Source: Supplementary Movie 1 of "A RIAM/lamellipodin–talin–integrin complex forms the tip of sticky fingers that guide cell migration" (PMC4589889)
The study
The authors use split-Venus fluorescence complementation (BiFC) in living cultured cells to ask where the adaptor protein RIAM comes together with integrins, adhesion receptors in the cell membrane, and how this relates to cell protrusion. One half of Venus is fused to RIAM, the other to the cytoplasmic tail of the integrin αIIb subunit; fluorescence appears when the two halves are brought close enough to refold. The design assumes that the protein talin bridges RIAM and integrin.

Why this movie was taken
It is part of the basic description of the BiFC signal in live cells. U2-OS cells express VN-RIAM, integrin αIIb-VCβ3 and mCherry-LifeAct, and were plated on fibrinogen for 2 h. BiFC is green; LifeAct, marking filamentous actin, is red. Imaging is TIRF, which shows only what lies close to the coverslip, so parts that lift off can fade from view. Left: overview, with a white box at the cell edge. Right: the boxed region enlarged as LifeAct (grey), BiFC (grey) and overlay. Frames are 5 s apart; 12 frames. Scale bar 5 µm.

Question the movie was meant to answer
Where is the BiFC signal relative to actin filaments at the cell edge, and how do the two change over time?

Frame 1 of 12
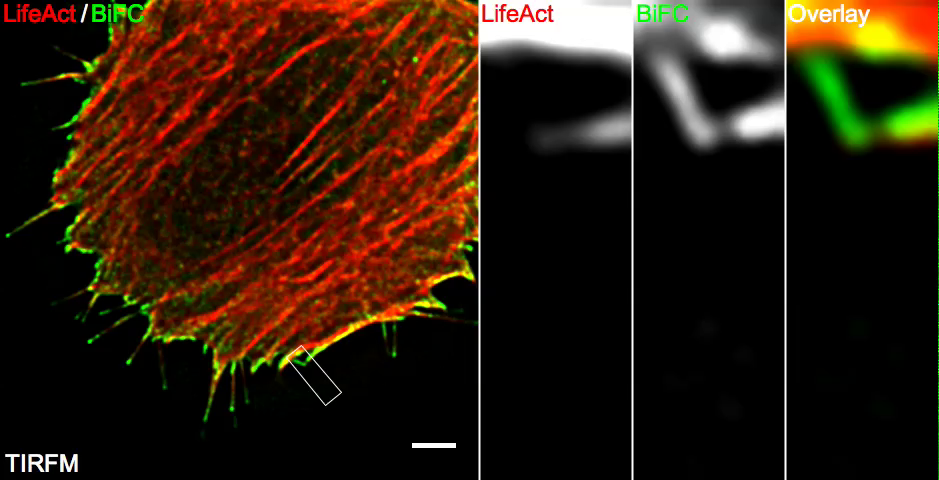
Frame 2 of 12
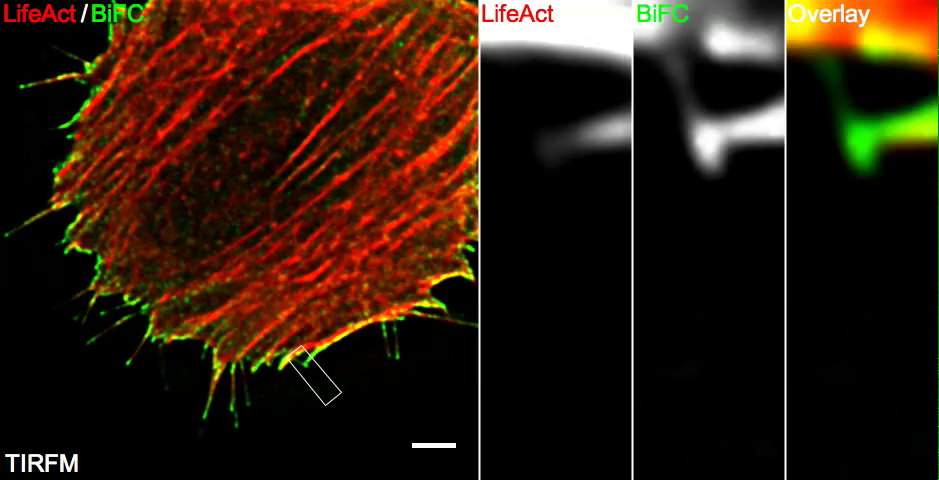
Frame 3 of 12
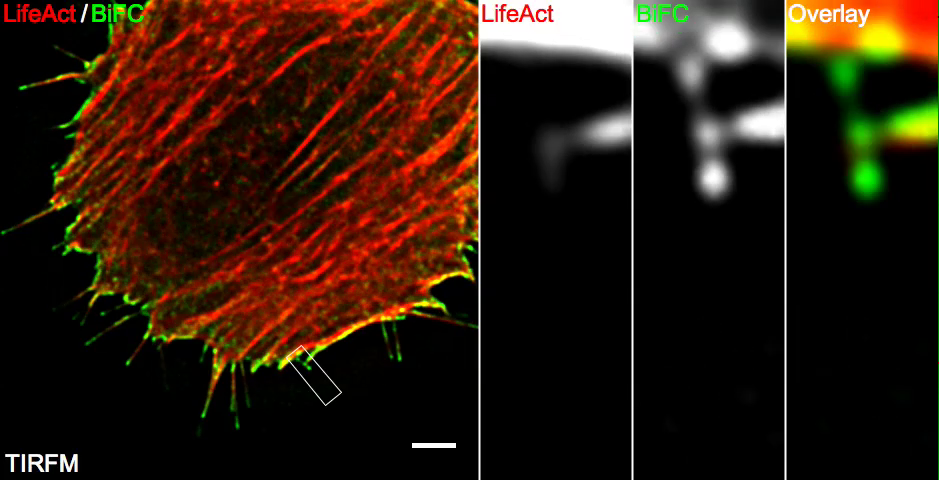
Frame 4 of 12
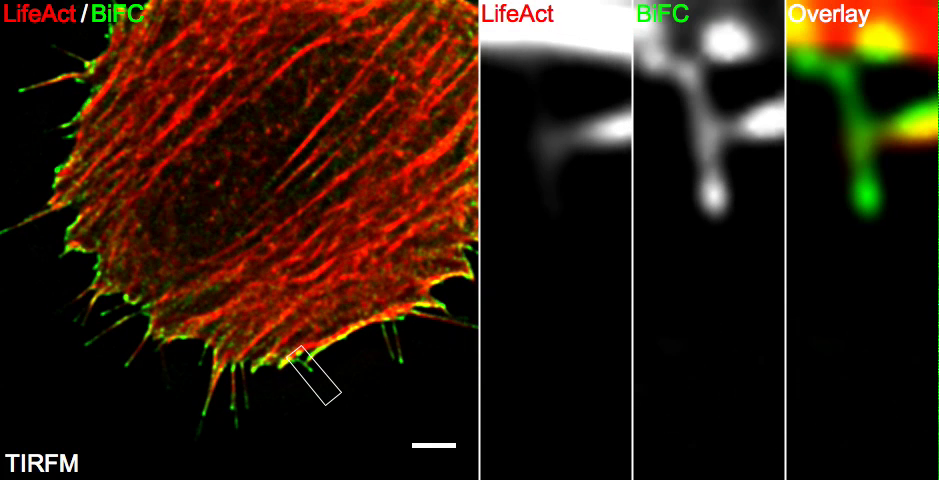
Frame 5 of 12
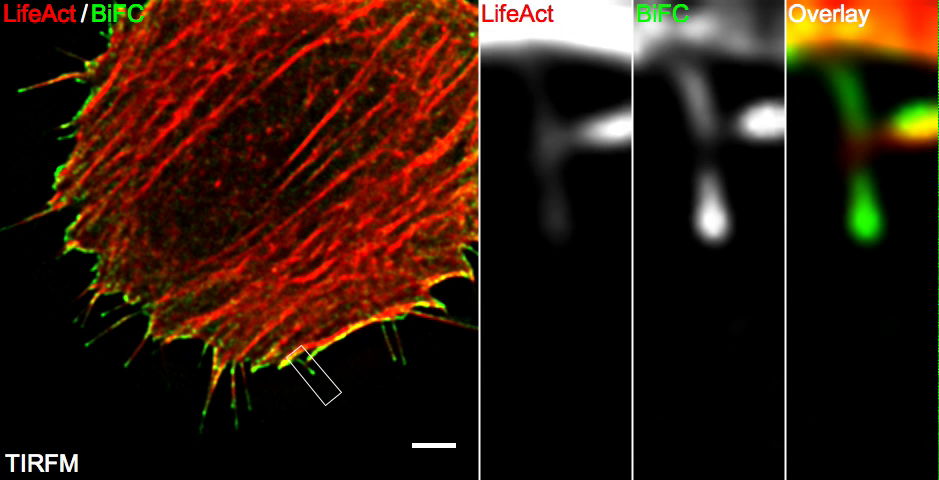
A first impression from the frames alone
Filopodium grows from the apex of a BiFC-rich, actin-poor arch, and a second arch repeats the first steps. Seen: in frame 1 a BiFC-bright process with no detectable LifeAct meets an actin-containing segment at an angle, enclosing a dark space. BiFC concentrates at the vertex in frame 2, and the filopodium elongates from that point. On the adjacent edge a BiFC-rich finger lengthens (frames 9-10), forms an arch (frame 11) and gains a BiFC knob at its outermost point (frame 12). Known: curved membrane and converging filaments are both proposed starting points for filopodia. Inference: an arch of RIAM-integrin-rich membrane may be a precursor geometry, its bend collecting complexes before actin is detectable. Alternatives: the arch is the rim of a thin veil whose interior is out of the TIRF field, a bent older filopodium, or a retraction fibre. Only one complete outgrowth and one unfinished repeat are seen.

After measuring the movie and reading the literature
Two cell-edge fingers touch; a filopodium may follow
At the edge of a human cell, a filopodium grew from the bend of a bright arch of RIAM-integrin signal; in other examples such arches formed when two thin processes touched, but clear new growth from the bend was seen in only 1 of 6 arches.

First, what is missing: no test here shows that the arch causes a filopodium. That needs a membrane marker, unclipped images and a blind count of arch and non-arch sites. Of 6 arches found by eye in three movies, a filopodium clearly grew from the bend in 1 and possibly in 1; one gained only a knob, one closed as its movie ended, and two vanished without outgrowth.

Filopodia are thin actin fingers whose tips, in these cells, carry a RIAM-talin-integrin complex read out as BiFC. The arch in the enlarged region is real. In frame 1 its left arm is bright in BiFC (171-210) with LifeAct at 0-1, and it meets a LifeAct-containing right arm. In frame 2 the left arm dims to 30-46 as the bend saturates, and the tip then advances about 3 um in 55 s (approximate scale). A second site shows a green finger, a closed arch and then a V with a knob. But actin is already at the bend in frame 1, so BiFC does not clearly precede it there. The background is clipped to black, so a dark gap may hide membrane. Pixel counts at the second site show no rise in BiFC as the arch closes.

Joining of separate processes was filmed in 3 of the 6 arches: the second main arch, one in the confocal movie and one in the alpha5beta1 movie. I favour touching processes at about 50%. Against it, the only arch with clear outgrowth was already formed when filming began, and the confocal filopodium may be just one of the two spikes growing on; the interior of that triangle also looks slightly grey. The main rival is the rim of a thin veil (30%): in the vinculin movie similar bright rims bound a dim, non-zero interior. A special curvature precursor is least supported (10%), since at least two spikes start without an arch.

The paper shows this cell in Figure 1b, arch included in the overview, but its montage appears to start one frame later, and the passages read do not discuss the geometry. Figures 2-8 were not opened. The nearest published work opened describes myosin X puncta that move along the edge, fuse and start a filopodium. What remains new is modest: RIAM-integrin signal and contact between protruded processes, with one clear outgrowth.

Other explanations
1) Rim of a thin veil with its interior out of the TIRF field or below the display cut-off, about 30%. For: in the vinculin movie BiFC-rich rims enclose a dim, non-zero interior (about 16-55 against about 0-5 outside, frame 1) with a filopodium at the corner (Supplementary Figure 3b); the paper reports BiFC at lamellipodial edges. Against: the holes in the main movie reach 0, though clipped; the second arch starts as a finger. Not excluded for the first arch.
2) Arch as a curvature precursor that collects RIAM-integrin before actin, about 10%. For: BiFC moves from arm to vertex in frames 1-2 (1 arch). Against: vertex LifeAct is already 38-43 in frame 1; 2 of 6 arches end with no outgrowth; at least 2 spikes arise without an arch. No membrane marker.
3) Bent older filopodium or retraction fibre, about 7% as sole cause. For: the first arch is already bent in frame 1. Against: left arm and side branch remain as the tip grows.
4) Display or deconvolution artefact, about 3%. For: clipping creates apparent emptiness. Against: structures persist and move coherently.

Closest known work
Nearest, opened (passages): PMC5651867. Myosin X puncta move sideways along the leading edge, two puncta fuse, actin converges and a filopodium starts there; actin, Arp2/3 and vinculin/integrin gather first. Same: tip-complex material gathers at one edge point and a filopodium follows. Left as new: RIAM-integrin BiFC as the marker and contact between already protruded processes around a dark gap, with 1 clear outgrowth. It also describes convergent elongation and lambda-precursors.
PMC4167701 (opened, passages): lamellipodia overrun filopodial beta3-integrin shaft adhesions; related edge behaviour, not initiation.
Not opened, abstracts only: PMC10022686 and PMC8456781 (lamellipodin, talin and myosin X at filopodia tips), PMC4634128 (IRSp53 senses negative curvature), PMC4543927 (lamellipodin clusters Ena/VASP).
Six searches returned no paper on RIAM-integrin arches; the original lambda-precursor paper was searched for but not returned, so absence is weak evidence.

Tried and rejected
The strict claim that the bend gathers complexes before any actin: rejected at the vertex, LifeAct 38-43 in frame 1. Looking for a veil inside the main-movie arch by raising gain: not decisive, pixels are clipped. Fixed-window counts for the second arch: green-dominant pixels 113, 107, 140, 131, 100, 133 in frames 7-12, mixed with edge signal and with no rise at arch closure, so they do not support BiFC accumulation there. The arch as a necessary start: rejected, at least 2 spikes without one. Filopodia that fade in and out elsewhere in the main movie were not scored, since TIRF lift-off can mimic initiation. No blind count and no base rate.

